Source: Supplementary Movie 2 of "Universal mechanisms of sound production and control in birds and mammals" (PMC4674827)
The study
The authors remove the syrinx, the vocal organ of birds, from several species, mount it in a pressurised chamber and blow air through it. They film it at high speed while recording sound, to test which physical mechanism produces the sound and how it is controlled.

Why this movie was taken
It shows the syrinx of an adult elegant-crested tinamou (Eudromia elegans) ex vivo during sound production. For tissue-motion imaging, bronchial pressure was ramped at constant air sac pressure. The view is a single greyscale frontal panel; light passes through the organ (transillumination) so that the inner edges of the paired lateral vibratory masses (LVMs) can be seen. In this species the muscle M. syringealis was dissected apart to allow this. There is no fluorescent marker. The visible thin wires are nichrome electrodes for micro-electroglottography (18 µm according to the caption). Recorded at 4,000 frames per second and slowed 133 times; no clock or scale bar is visible in the supplied frames. The last supplied frame is much darker, possibly a fade-out.

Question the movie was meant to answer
How do the inner edges of the LVMs move, if at all, within each cycle during sound production, and does the motion differ along their length?

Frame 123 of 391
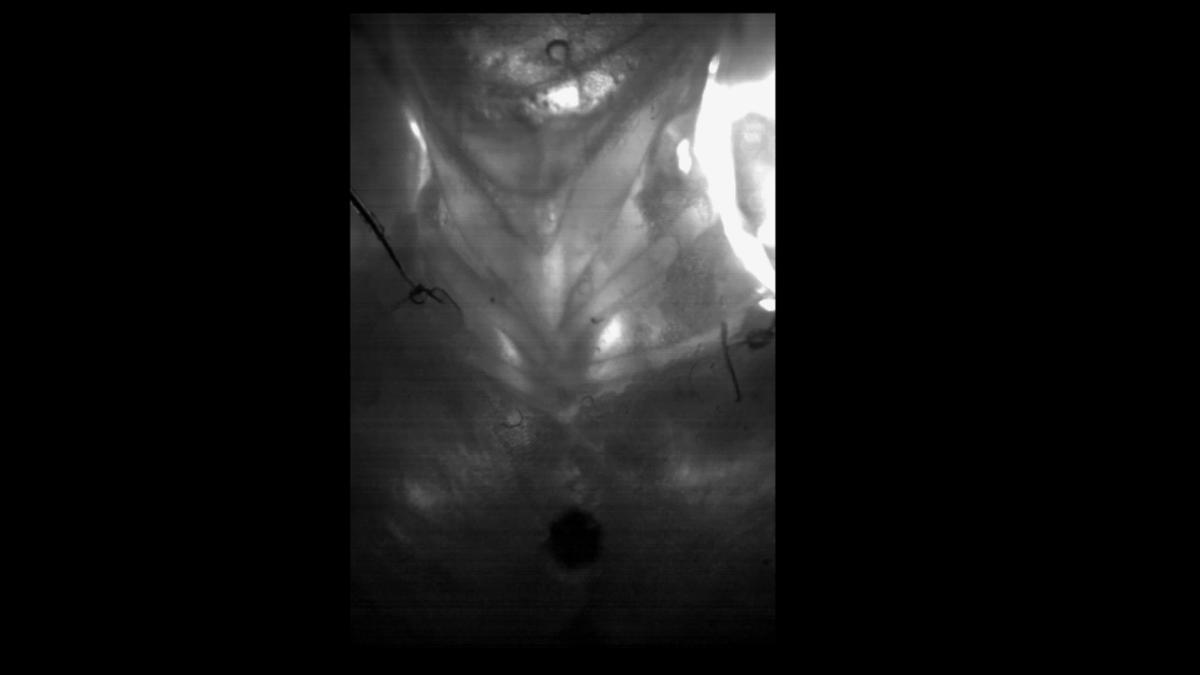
The tinamou syrinx sits where the airway divides, and carries a pair of lateral vibratory masses (LVMs), soft tissue cushions that project into the air passage from its side walls. In a living bird, the respiratory muscles drive air from the bronchi past the LVMs into the trachea, while air sac pressure and syringeal muscles set how far they protrude and how tense they are. Here the muscles are passive and M. syringealis has been parted, so changing bronchial pressure against constant air sac pressure is the imposed change. If flow and tissue elasticity drive sound, the inner LVM edges should move in every cycle, perhaps out of phase along their length; a pure whistle would not need such motion.

The organ is mounted between fine electrode wires, meant to sense changing tissue contact. Transmitted light shows paired translucent bands converging on the midline. A droplet-lined bright window fills the wide crotch between them, and a pale strip lies near their junction. In the dove filmed for the same study, tracheal light forms a similar wedge that narrows toward the bronchi, so the crotch is probably the tracheal side and the junction the bronchial side, though nothing in this view marks it. Bright patches flank the junction, larger on one side, perhaps from dissection or tilt. One frame, a 0.25-millisecond sample, cannot show whether the LVMs are vibrating or which phase they are in.

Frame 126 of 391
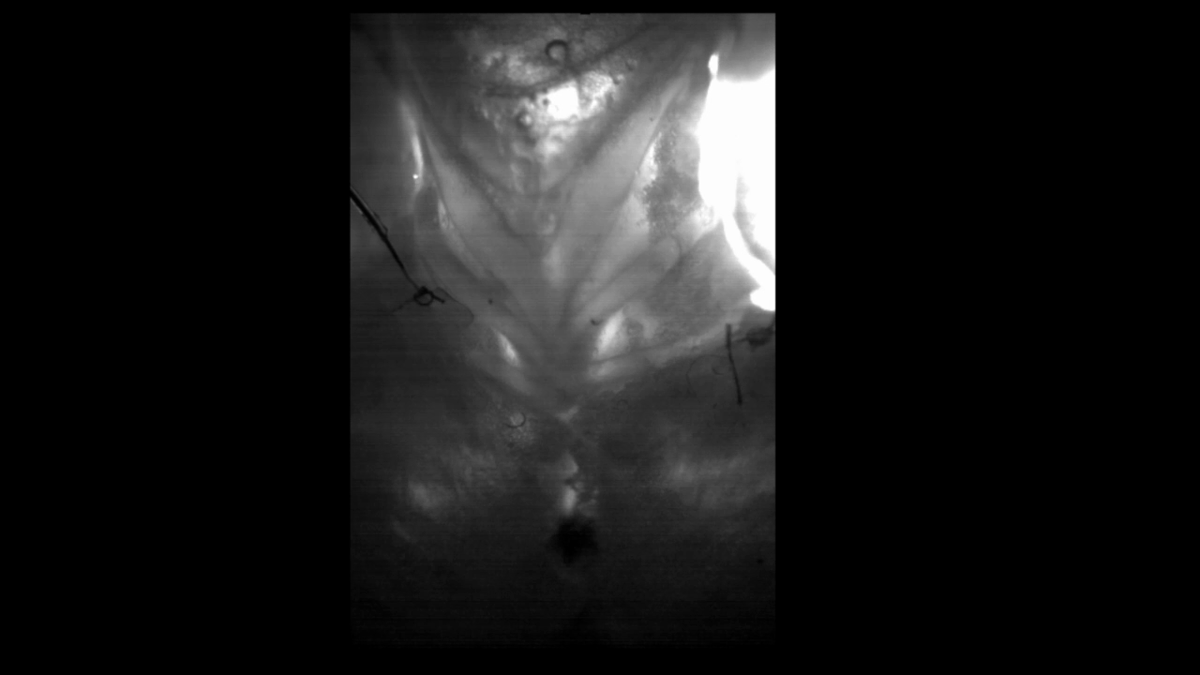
The soft walls of the syrinx are now visibly moving, and different levels move in opposite ways. Over three steps, nominally 0.75 ms, the pale strip near the junction dims and shortens, as expected if the inner LVM edges swing toward the midline there and narrow the light path. In the same steps the crotch opens: its bright area more than doubles and light pushes down the midline toward the junction. One region closing while its neighbour opens is the first sign that the edges do not move as one unit, and it rules out a lamp fluctuation. The strip is therefore more likely a gap or compliant fold than fixed tissue, though its blurred borders do not prove contact. The patch beside the junction narrows on one side and changes less on the other.

Beyond the junction, away from the crotch, a bright slit appears as the strip fades and the dark spot beside it shrinks. This hints at a further phase difference along the airway, although a tilting wet surface could also make it.

The bronchial pressure ramp should be too slow to drive this, so airflow acting on elastic tissue is the likelier cause. Nothing has reversed yet, so a cycle is not shown. The outer membranes also shift, so part of the change is whole-organ movement.

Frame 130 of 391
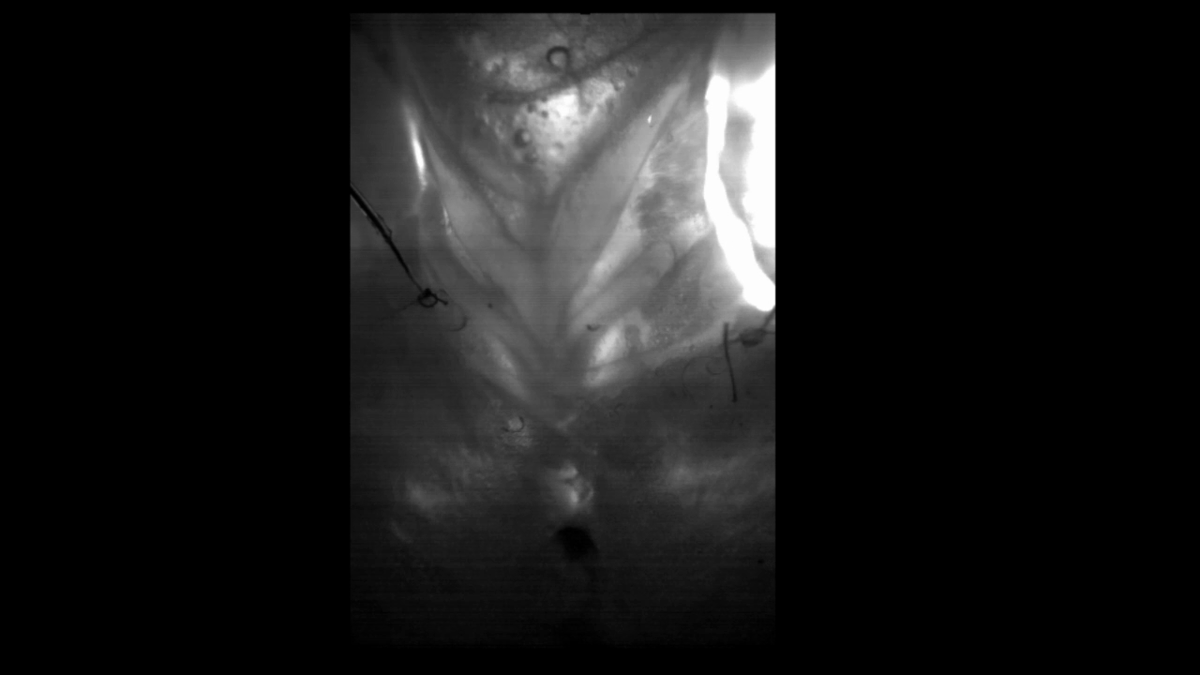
The narrow end of the two soft walls finishes closing while the crotch reaches its widest, and only then does the crotch begin to close. The pale strip near the junction is gone within about two steps (nominally 0.5 ms), while droplets stay fully lit in a crotch that is widest two steps after the last frame. A dark front then moves up from the junction into the crotch's narrow tip, covering the droplets there and leaving a dark seam; the rest of the window is still lit. This zipper-like order, narrow end first, shows that the inner LVM edges do not move in step along their length, although a dark seam shows overlap or thickening in projection and cannot prove contact.

On the better-lit side, the bright border along the band's outer flank lengthens toward the junction, as if the whole cushion were swinging medially and thinning the tissue behind it. The outer membrane beside it also deforms, probably pushed by the same pressure changes.

The slit beyond the junction changes shape but stays lit, along with the open crotch. The crotch has now opened and begun to reverse within about 1.75 ms, but the junction has only closed, so a full cycle is still unproven.

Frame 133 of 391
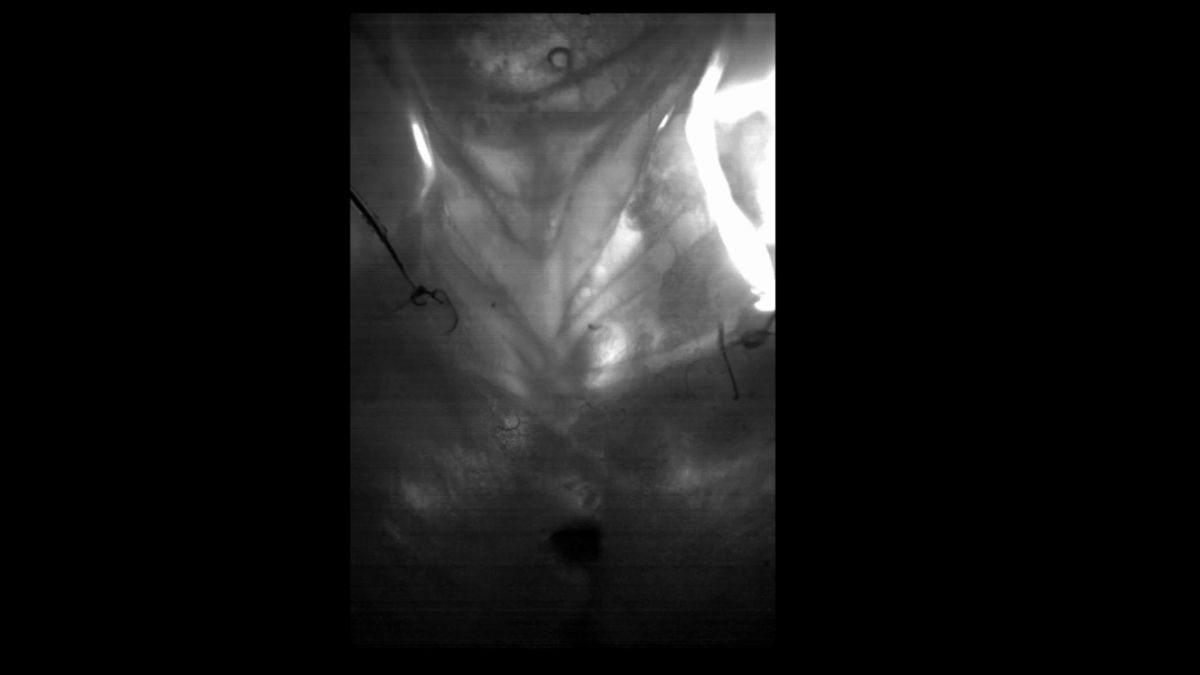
The narrow end of the vibrating walls has begun to reverse while the wide end is still closing, the clearest evidence so far that the inner LVM edges move out of phase along their length. Near the junction, the seam that had gone dark lightens within about two steps and becomes a distinct pale strip, while in the wide crotch an arched tissue front keeps advancing and covers nearly all the droplet-filled window. Closing and reopening both start at the junction, as in a wave travelling along the elastic edge.

In mammalian vocal folds a surface wave runs with the airflow, and the resulting phase difference lets the flow feed energy into the tissue (PMC9533394). If the junction is the bronchial side, this wave also runs with the airflow.

The slit beyond the junction fades as the strip returns, strengthening the case for a phase difference there. The flank patch brightens and the outer membrane bends, its part beside the crotch moving inward, so deeper tissue joins the motion. One reversal is still not a repeated cycle.

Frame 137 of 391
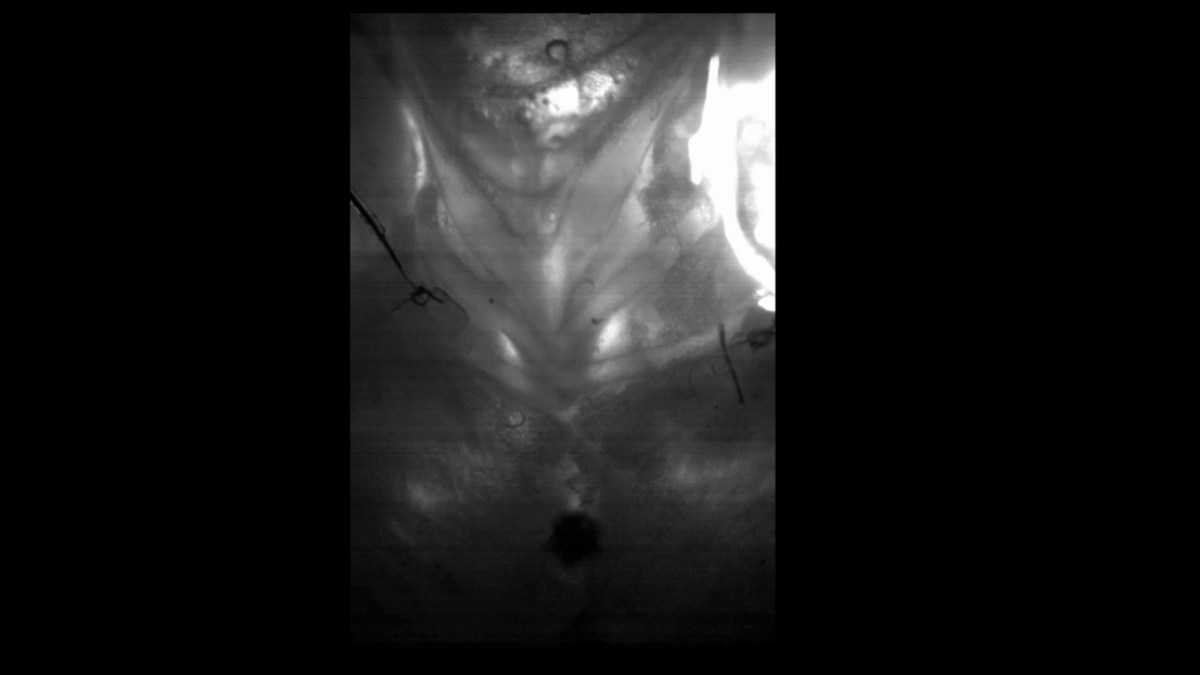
The wide end of the vibrating walls now reverses too, so light returns along most of the visible midline. The junction strip brightens into a spindle-shaped window. In the crotch, light first returns one step after the last frame, at the wide rim, and then also through the midline beneath the arched front, until the droplets show again. The crotch thus lags the junction by roughly 0.5 to 1 ms. Closing had run in one direction from the junction to the wide rim, but within the crotch reopening does not simply retrace that order: the rim lights first and the arched front thins last. A wave along the inner LVM edges still explains the overall lag, perhaps with overlapping tissue layers in the crotch.

On the better-lit side, the band's bright outer flank dims, mainly near the junction, as expected if the cushion swings back laterally and thickens the tissue behind it. Because midline and flank change in opposite directions, a lamp fluctuation cannot explain this. A patch also brightens on the other side of the junction, so both sides take part. Elastic recoil and intraluminal pressure probably drive the opening together. The walls again look much as they did 13 frames earlier, so one full cycle of about 3.3 ms is complete, although repetition over many cycles is not yet shown.

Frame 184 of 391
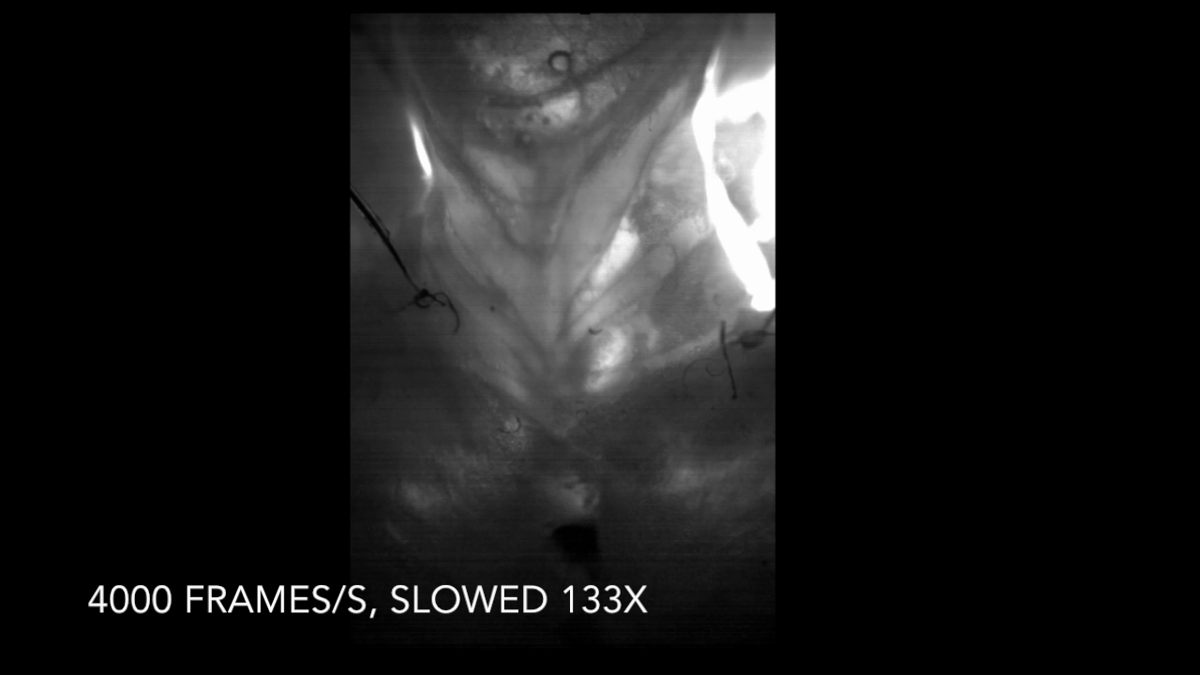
The syrinx is now in sustained oscillation: the walls return to nearly the same state cycle after cycle. The pattern recurs about every 13 frames, roughly 3.3 ms or 305 Hz, far too fast for the pressure ramp to drive. Steady airflow exchanging energy with elastic tissue, as in vocal folds, is the likely driver, though sound is not shown here.

In each cycle the junction strip opens first while the crotch is covered. The crotch then opens, and reaches its widest after the junction has darkened again; finally the arched front sweeps back over it. The inner LVM edges thus move out of phase along their length, as in a travelling wave. The crotch follows the junction by about 1.2 ms, a little over a third of a cycle. The flank patch pulses almost exactly opposite to the crotch, brightening as the crotch closes, so the cushion's outer side is tied more closely to the wide end than to the junction. Dark seams still cannot prove contact.

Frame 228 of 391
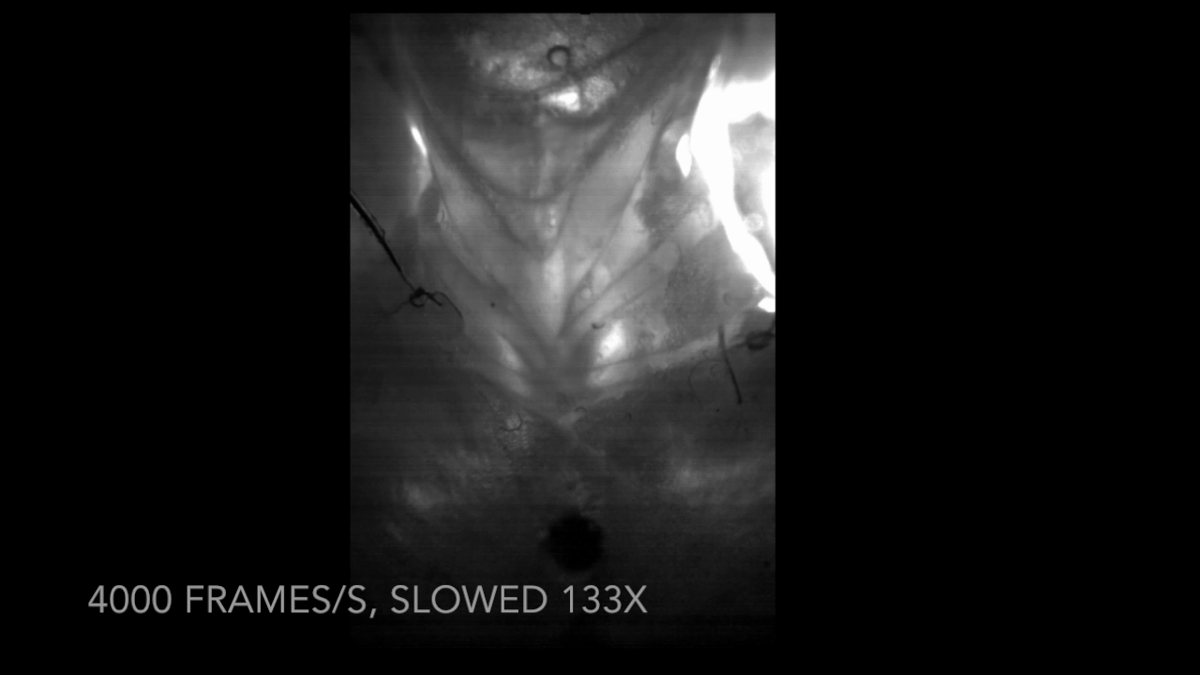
The tinamou syrinx holds its oscillation over about three more cycles, but the cycle lengthens slightly. Successive cycles take about 13.3 to 13.8 frames, or 3.3 to 3.5 ms (roughly 300 to 290 Hz), against about 13 before. The change is small but goes the same way at the junction, crotch and flank, so it is more than counting error. The imposed pressure ramp could be shifting the rhythm, although pressure itself is not shown.

Following one cycle shows how the inner LVM edges part. The gap, or thinned fold, appears at the junction and extends toward the crotch, which opens until the two bright regions nearly join along the midline. The junction darkens while the crotch is still wide, then the arched front closes over the crotch from its narrow end outward. The bright region thus travels along the edges, which a simple in-step flapping would not produce. Between passes, nearly the whole midline is dark for about one frame, suggesting brief closure, though overlap without contact would look the same. Fluctuating pressure and elastic recoil probably sustain the wave together, and the flanks on both sides pulse with the same rhythm.

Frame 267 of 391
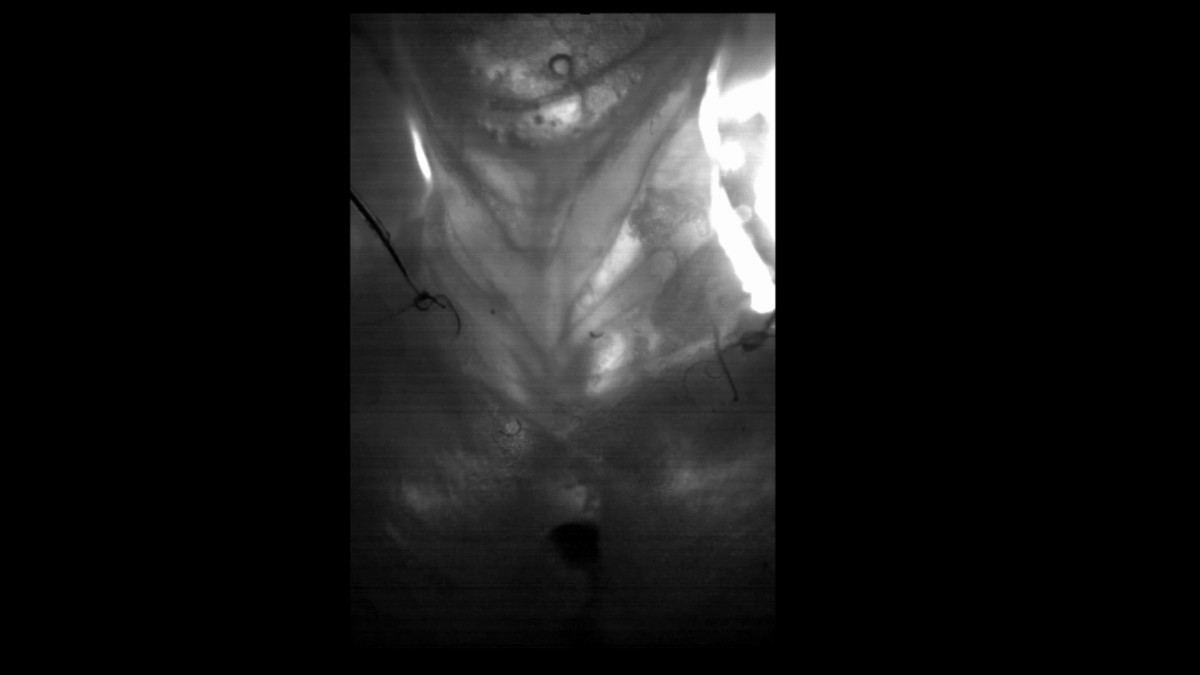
The tinamou syrinx keeps its regular oscillation over nearly three more cycles, while the rhythm goes on slowing gently. Cycles now take about 14 to 14.4 frames, or 3.5 to 3.6 ms (roughly 285 to 278 Hz), with no break in the wave pattern.

The inner LVM edges open at the junction first. The crotch then opens over about 1 to 1.5 ms, beginning before the junction shuts, so both regions are briefly lit together. It closes from its narrow end outward in about 0.75 to 1 ms, so closing is no slower than opening and tends to be quicker. The slit beyond the junction brightens with the crotch, lagging it slightly and nearly opposite to the junction strip, although surface tilt remains possible there.

If the junction is upstream, the channel would narrow along the flow during opening and widen during closing. In vocal folds this gives stronger driving pressure on opening walls and weaker pressure during closing, adding energy each cycle (PMC9533394). The same probably sustains this wave, but pressure and contact are not visible.

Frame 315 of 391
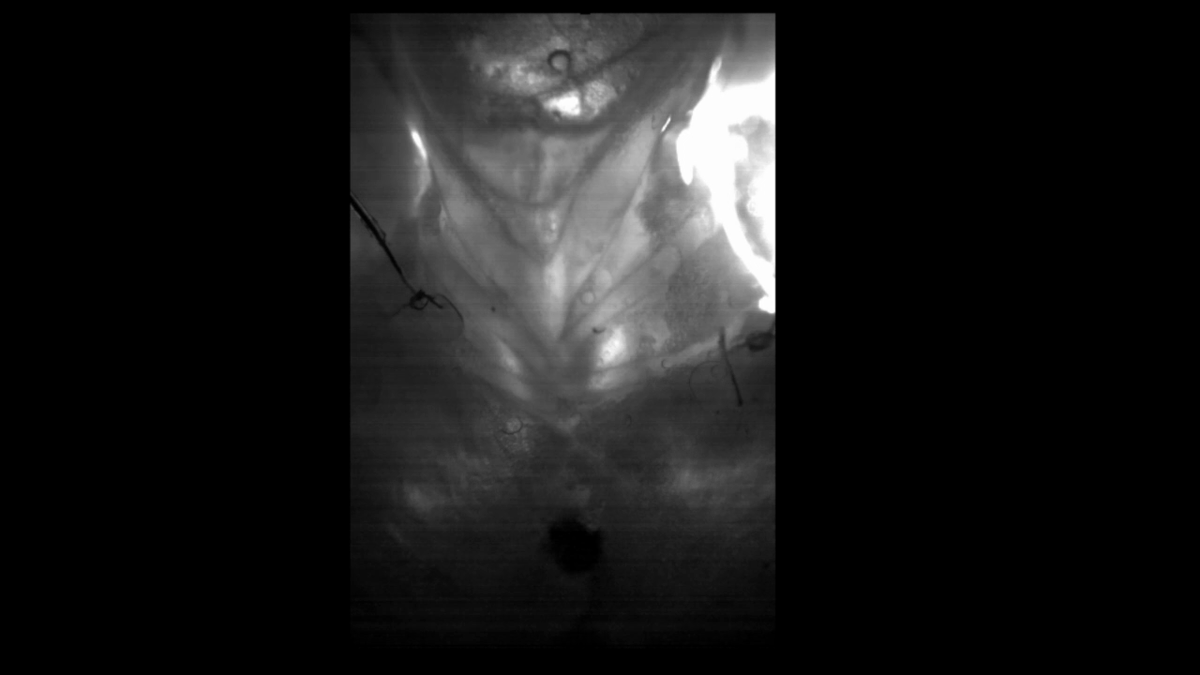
The tinamou syrinx keeps its self-sustained oscillation, with no loss of the wave along the inner LVM edges. Its cycles lengthen from about 14.3 to 15 frames, or 3.6 to 3.75 ms (roughly 280 to 267 Hz). Junction, crotch and flank all slow together, so the change belongs to the vibrating system as a whole; the pressure ramp is a plausible cause, but is not recorded here.

In the current phase the junction strip is bright while the arched front covers the crotch. A pale midline seam already shows through this covering tissue, and one cycle earlier the same seam widened into the open crotch within about 0.5 ms. The edges therefore probably part beneath the front before the front has cleared, like a crest running ahead of the next opening. This fits a mucosal-type wave better than a hinged flap, although overlapping layers hide any contact. The flank patch is brightest just after the crotch closes, while the junction is reopening, then dims as the junction strip reaches its peak, so the cushion's deeper tissue moves too.

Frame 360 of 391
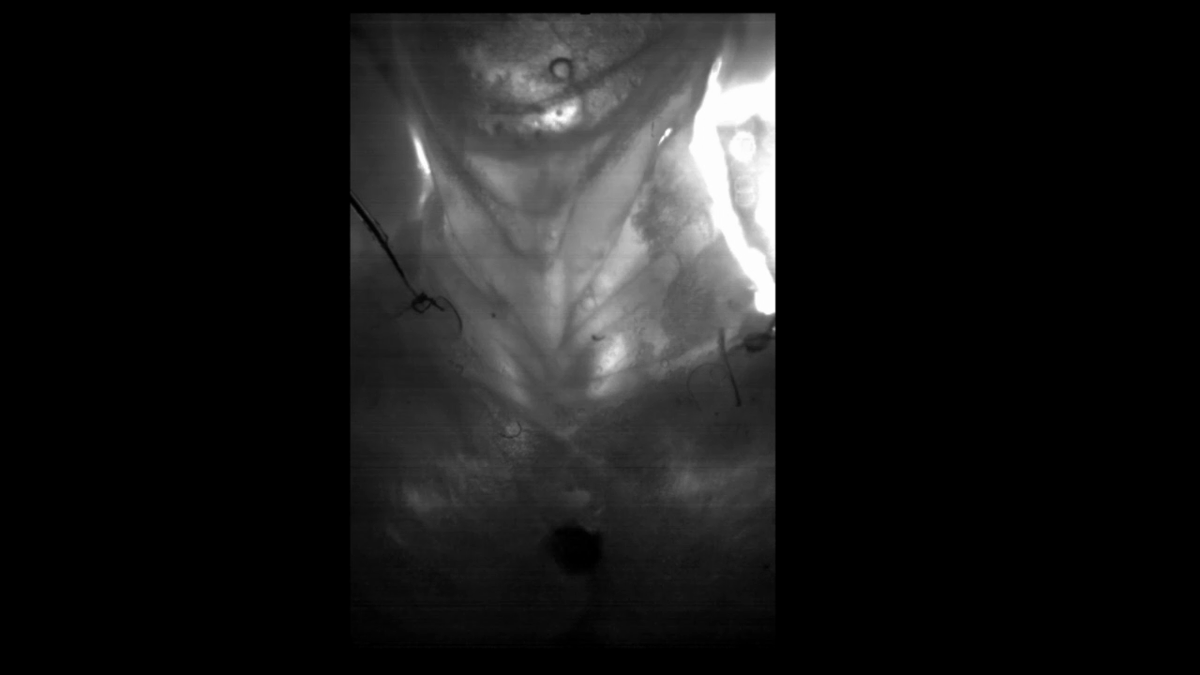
The tinamou syrinx still sustains the wave along its inner LVM edges, and its rhythm has slowed further. Cycles lengthen from about 15 to 16 frames, or 3.75 to 4 ms (roughly 267 to 250 Hz). Changing bronchial pressure could retune the tissue this way: in the isolated zebra finch syrinx, pitch shifts smoothly with bronchial and air sac pressures (PMC7979720). The ramp's direction is unstated here, so the link is a guess.

In this cycle the crotch opens at its rim and through the midline seam and joins the lit junction, then stays wide while the junction darkens. As the arched front finishes closing the crotch from its narrow end, the junction is already relighting. The moment when nearly the whole midline was dark has therefore gone: about a fifth stays lit even at the darkest instant, and a closed-looking zone travels along the edges instead. If junction and crotch lie in series, that zone could still interrupt the airflow each cycle, releasing a pulse only when both openings join. Such pulses would produce sound, but neither flow nor true contact is visible.

